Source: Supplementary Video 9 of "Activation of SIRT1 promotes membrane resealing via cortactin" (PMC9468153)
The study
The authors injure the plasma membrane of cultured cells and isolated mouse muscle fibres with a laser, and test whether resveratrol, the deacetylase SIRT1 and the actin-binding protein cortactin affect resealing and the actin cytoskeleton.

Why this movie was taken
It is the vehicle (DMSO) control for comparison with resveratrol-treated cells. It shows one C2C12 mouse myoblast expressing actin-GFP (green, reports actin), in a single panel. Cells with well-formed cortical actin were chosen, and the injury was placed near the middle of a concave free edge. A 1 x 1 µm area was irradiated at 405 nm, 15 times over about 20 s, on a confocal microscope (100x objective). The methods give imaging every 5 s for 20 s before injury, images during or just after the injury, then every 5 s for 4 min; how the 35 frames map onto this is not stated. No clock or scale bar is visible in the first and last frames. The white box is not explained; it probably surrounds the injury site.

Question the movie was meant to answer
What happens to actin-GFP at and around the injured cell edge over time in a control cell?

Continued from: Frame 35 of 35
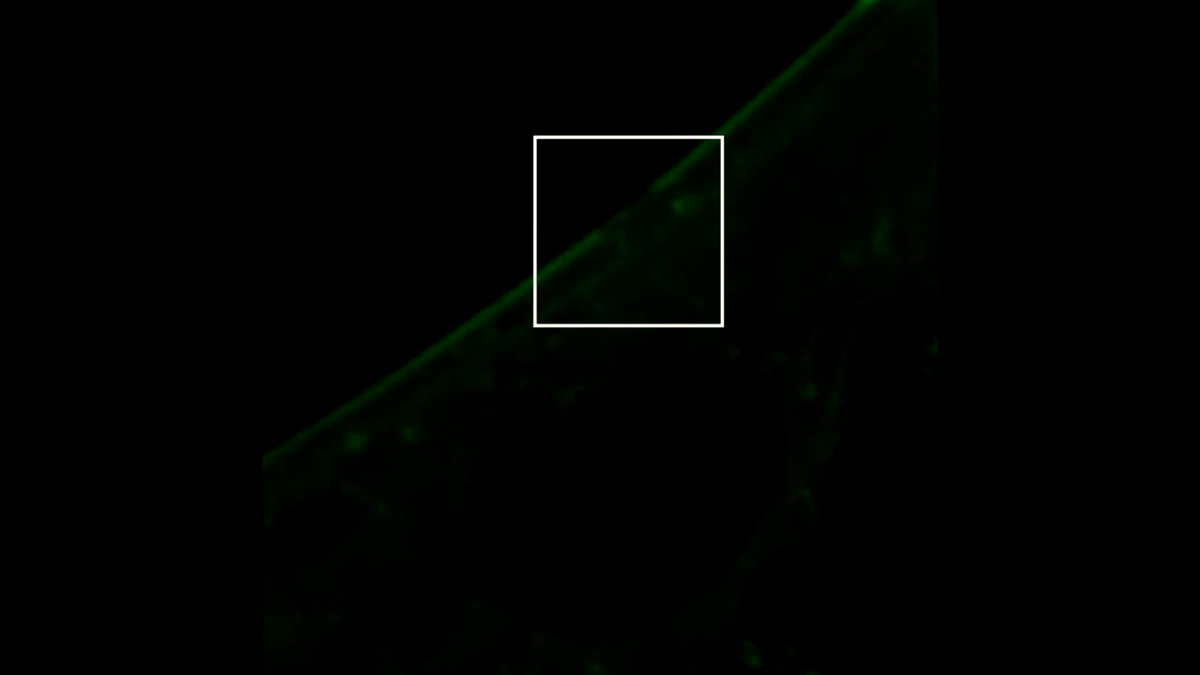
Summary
The myoblast bounds its concave free edge with an actin cable, probably myosin-tensioned, backed by a parallel inner bundle and restless cortical puncta. The edge is intact in frames 1–2. By frame 3, irradiation has removed a short stretch of cable signal and dimmed the haze and inner bundle behind it, by severing, depolymerisation, bleaching or a combination. The haze refills by about frame 10. A thin cortical line grows from one side, reaching about two fifths of the cable's signal over half the gap by frame 16, then levels off; the other half stays near cytoplasmic level. The thick cable never returns. A diffuse patch builds behind the opposite cut end (frames 17–22), loosens and regathers (27–31) and gives way to a compact punctum (32–35).

The edge is not fixed. Near the wound it moves inward by almost one cable width in all, about half of it by frame 9, while the inner bundle stays nearly in place. The gap widens by about 15%, mostly by frame 11. Frame spacing is unconfirmed and may be uneven: the first few and last few frames differ more from their neighbours, in this and two other movies of the set.

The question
In this control cell, actin-GFP is lost abruptly (frame 3), recovers partly and unevenly along the margin (frames 4–16), then plateaus. Weak, changing actin appears behind one end (17–35), but no strong accumulation forms. The movie answers clearly that the thick cable does not return. It answers only partly how actin responds: bleaching is not separated from filament loss, and distant puncta also turn over. In another cell of the series (Supplementary Video 10, treatment not stated in the file), actin visibly accumulates around the injury within a similar number of frames, so such a response would probably have been seen here. One cell of each cannot establish a resveratrol effect, and membrane sealing is not reported.

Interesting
1. The edge yields inward fastest just after injury, most near the wound and less toward its far parts. Edge-fibre line tension normally balances the inward pull of membrane and cortex (PMC4812326), so a weakened cable could bow inward. The shift is well supported, its cause uncertain. In earlier work, control C2C12 membranes protruded at the wound by 4 min, whereas SIRT1-pathway inhibition with nicotinamide left them concave (PMC6594621); no protrusion is seen here. Sham-irradiated and blebbistatin-treated cells with a membrane dye would test this.

2. The cut ends separate only slightly after frame 3, although another injured cell (Supplementary Video 11) retracts widely. Anchorage may restrain them, bleached filaments may bridge the gap, or recoil may have finished during irradiation. I am confident visible recoil is small, unsure why. Faster imaging during irradiation, a second actin label and lower-dose bleaching of GFP alone would distinguish these.

3. Recovery is lopsided: a cortical line on one side, a loose patch and then a punctum on the other. Bleached stress fibres elsewhere recover evenly with a time constant near 5 min (PMC9639824), so local assembly or uneven filament survival seems likelier than simple exchange. Confidence is moderate for the line and low for the punctum, because similar puncta occur elsewhere and focus may drift late. Imaging cortactin or Arp2/3, inhibiting Arp2/3 with CK-666, and comparing puncta frequency by distance from the wound would test it.

